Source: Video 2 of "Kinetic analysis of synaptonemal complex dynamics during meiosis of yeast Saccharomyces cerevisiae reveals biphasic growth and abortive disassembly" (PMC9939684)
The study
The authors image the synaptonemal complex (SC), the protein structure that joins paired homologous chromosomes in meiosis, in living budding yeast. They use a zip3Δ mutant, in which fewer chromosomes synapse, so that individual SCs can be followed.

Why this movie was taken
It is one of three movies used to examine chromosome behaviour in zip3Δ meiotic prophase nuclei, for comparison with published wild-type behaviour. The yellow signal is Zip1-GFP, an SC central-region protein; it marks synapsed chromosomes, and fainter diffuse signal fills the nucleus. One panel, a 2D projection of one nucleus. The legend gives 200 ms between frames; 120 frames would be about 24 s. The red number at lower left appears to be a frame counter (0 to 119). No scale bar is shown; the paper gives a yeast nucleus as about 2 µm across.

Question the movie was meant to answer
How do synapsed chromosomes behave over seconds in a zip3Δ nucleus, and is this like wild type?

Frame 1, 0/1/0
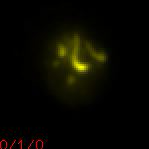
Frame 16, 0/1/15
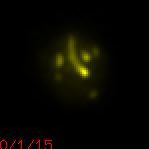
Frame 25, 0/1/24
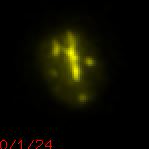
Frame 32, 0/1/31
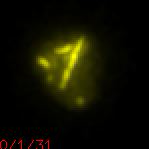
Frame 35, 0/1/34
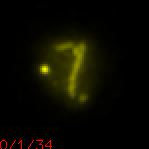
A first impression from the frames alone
The long SC repeatedly bends at a similar off-centre point, even after straightening: possible fixed hinge. Frames show the long SC bent with a long upper arm and a shorter lower arm at frames 1-18. It is straight or nearly straight at about 21-25 and 31-38. A similar asymmetric bend returns at 41-43 and again at about 72-114. Zip1 stays continuous across the bend in each case. Inference: a weak spot may exist along this bivalent, such as a centromere, a short poorly synapsed stretch, a crossover site, or a junction between two closely apposed SCs. Smooth bending of a uniform rod with both telomeres held at the envelope should put the bend near the middle, as seen at 45-58. Against a hinge: the symmetric U at 45-58, the arc curved the other way at 28, and foreshortening, which can move the apparent bend.

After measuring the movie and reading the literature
Long yeast chromosome bends at shifting places
A long paired chromosome in a living yeast nucleus often bends off-centre, but in about a third of its bent frames the bend lies in the other half, so a rigidly fixed hinge is unlikely although a softer region is not ruled out.

The synaptonemal complex joins paired chromosomes along their length. In this yeast nucleus one long example swings and bends for about 24 seconds, and the first reader asked whether it has a fixed hinge about one third from its lower end. The decisive tests, 3D curvature in the original stacks and a centromere label, cannot be run here.

The off-centre bend is real. I traced the long SC in 105 frames, of which 85 are bent, and 54 of the 85 have their sharpest point at or beyond 0.6 of the length, towards the lower end. It recurs after straight spells, as the reader said, in frames 39-44 and 72-111.

It does not stay there. Frames 27-30 bend near the middle in the opposite sense, 45-60 and 112-114 are near-symmetric, and 62, 63 and 66-68 bend near the upper end. The movie is a flat projection, so I also measured position by cumulative Zip1 brightness, which partly corrects for tilt. In 26 of 85 bent frames the bend then lies in the upper half. Simulated hinges at 0.67 or 0.60, viewed at random tilts and traced alike, do this in 2% and 6% of views; an evenly bending rod does so in 45%. The mean bend centre is 0.50, as for an even rod.

Viewing angle contributes without being the main cause. The lower arm is more than 1.5 times denser than the upper in 42 of 85 bent frames, which untilted simulated bends never produced (0 of 110 each). Yet 39 of the 54 off-centre frames stay off-centre after correction, and so do 12 of 26 frames with balanced density. Frames 87-100 even match the simulated hinge value, and 40% of peaks fall at 0.6-0.7 against 20% for an even rod. The data lie between the two models. A softer region therefore remains possible, at about 17%. Neighbouring frames repeat one another, leaving perhaps a dozen independent shapes.

Video3, with one SC, bends off-centre as often (48% of 215 bent frames, against 51%), and its bend ranges over 0.11-0.88 in a long run. Video1 is too crowded.

The source paper shows this nucleus and other bent SCs, and its text search gave nothing on bending. The other papers I opened treat motion and stiffness. What is new is only a bend measurement in one SC. I infer that pulls on the ends and neighbours shift the bend; that cause is untested.

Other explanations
1. A soft region near 0.6-0.75 in an otherwise flexible SC, about 17%. For: 39 of 85 bent frames combine an off-centre projected peak with a fluorescence peak at or beyond 0.6; three stretches (39-44, 72-86, 87-100) agree on that side. Against: few independent bends, and Zip1 density at 0.6-0.7 in straight frames 31-38 is 0.91-0.94 (1.09-1.20 in 20-26 and 56-65), so no consistent gap; a soft axis need not show one.

2. Rigidly fixed hinge (centromere, axis gap, crossover), about 4%. For: the same frames. Against: 26 of 85 peaks below 0.5, where hinges give 2-6%.

3. Two SCs end to end, about 4%. For: the source paper describes end-to-end connections like sausages on a string. Against: smooth U shapes in 45-60 and no lasting gap in straight frames.

4. Viewing angle alone, rejected: 12 of 26 balanced-density frames still peak at or beyond 0.6, including 41-44 and 89-93. As a contributor it is supported: 32 of 54 off-centre frames have density ratio above 1.5.

5. Overlap with small SCs: likely for the kink at frame 18, since 17 and 19 are nearly straight; frames 1-16 also have a close neighbour. It does not explain 72-111.

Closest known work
Nearest opened: PMC9939684, the source paper. Same: bent, moving SCs in zip3Δ, same nucleus in Image1.TIF. Left as new: only the measured bend position in one SC of one nucleus.

PMC8656277 (opened, passages): 3D tracking of one telomere-near locus in budding yeast; direct, indirect and paused motion. Same driving motion; tracks a spot, and no bend map in the passages seen.

PMC2533701 (opened, passages): Zip1-GFP pachytene movies at 1 s scored for motion; discusses chromosome stiffness in general; no bend position in the passages seen.

PMC2533404 (opened, passages): commentary on mechanical energy entering through telomeres; no bend data seen.

PMC7528058 (abstract only): mouse prophase chromosomes are about ten-fold stiffer than mitotic ones, also without SYCP1; different organism and method.

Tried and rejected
My own first reading, that the look is mostly viewing angle, failed: 39 of 54 off-centre frames stay off-centre after correction, and 12 of 26 balanced-density frames are off-centre too. Automatic tracing failed where SCs touch. The folded off-centre fraction does not separate models well: 49% hinge, 37% even rod, 51% here, 48% Video3. The rank correlation between density ratio and bend peak (0.43) has no usable p value because frames are autocorrelated. Frames 3-10, 97 and 115-120 were left out (overlap, end-on or ring). Video3 end identity could swap, and its saturated display rules out the fluorescence test. Simulated rods are planar with simple noise. No wild-type movie is available.

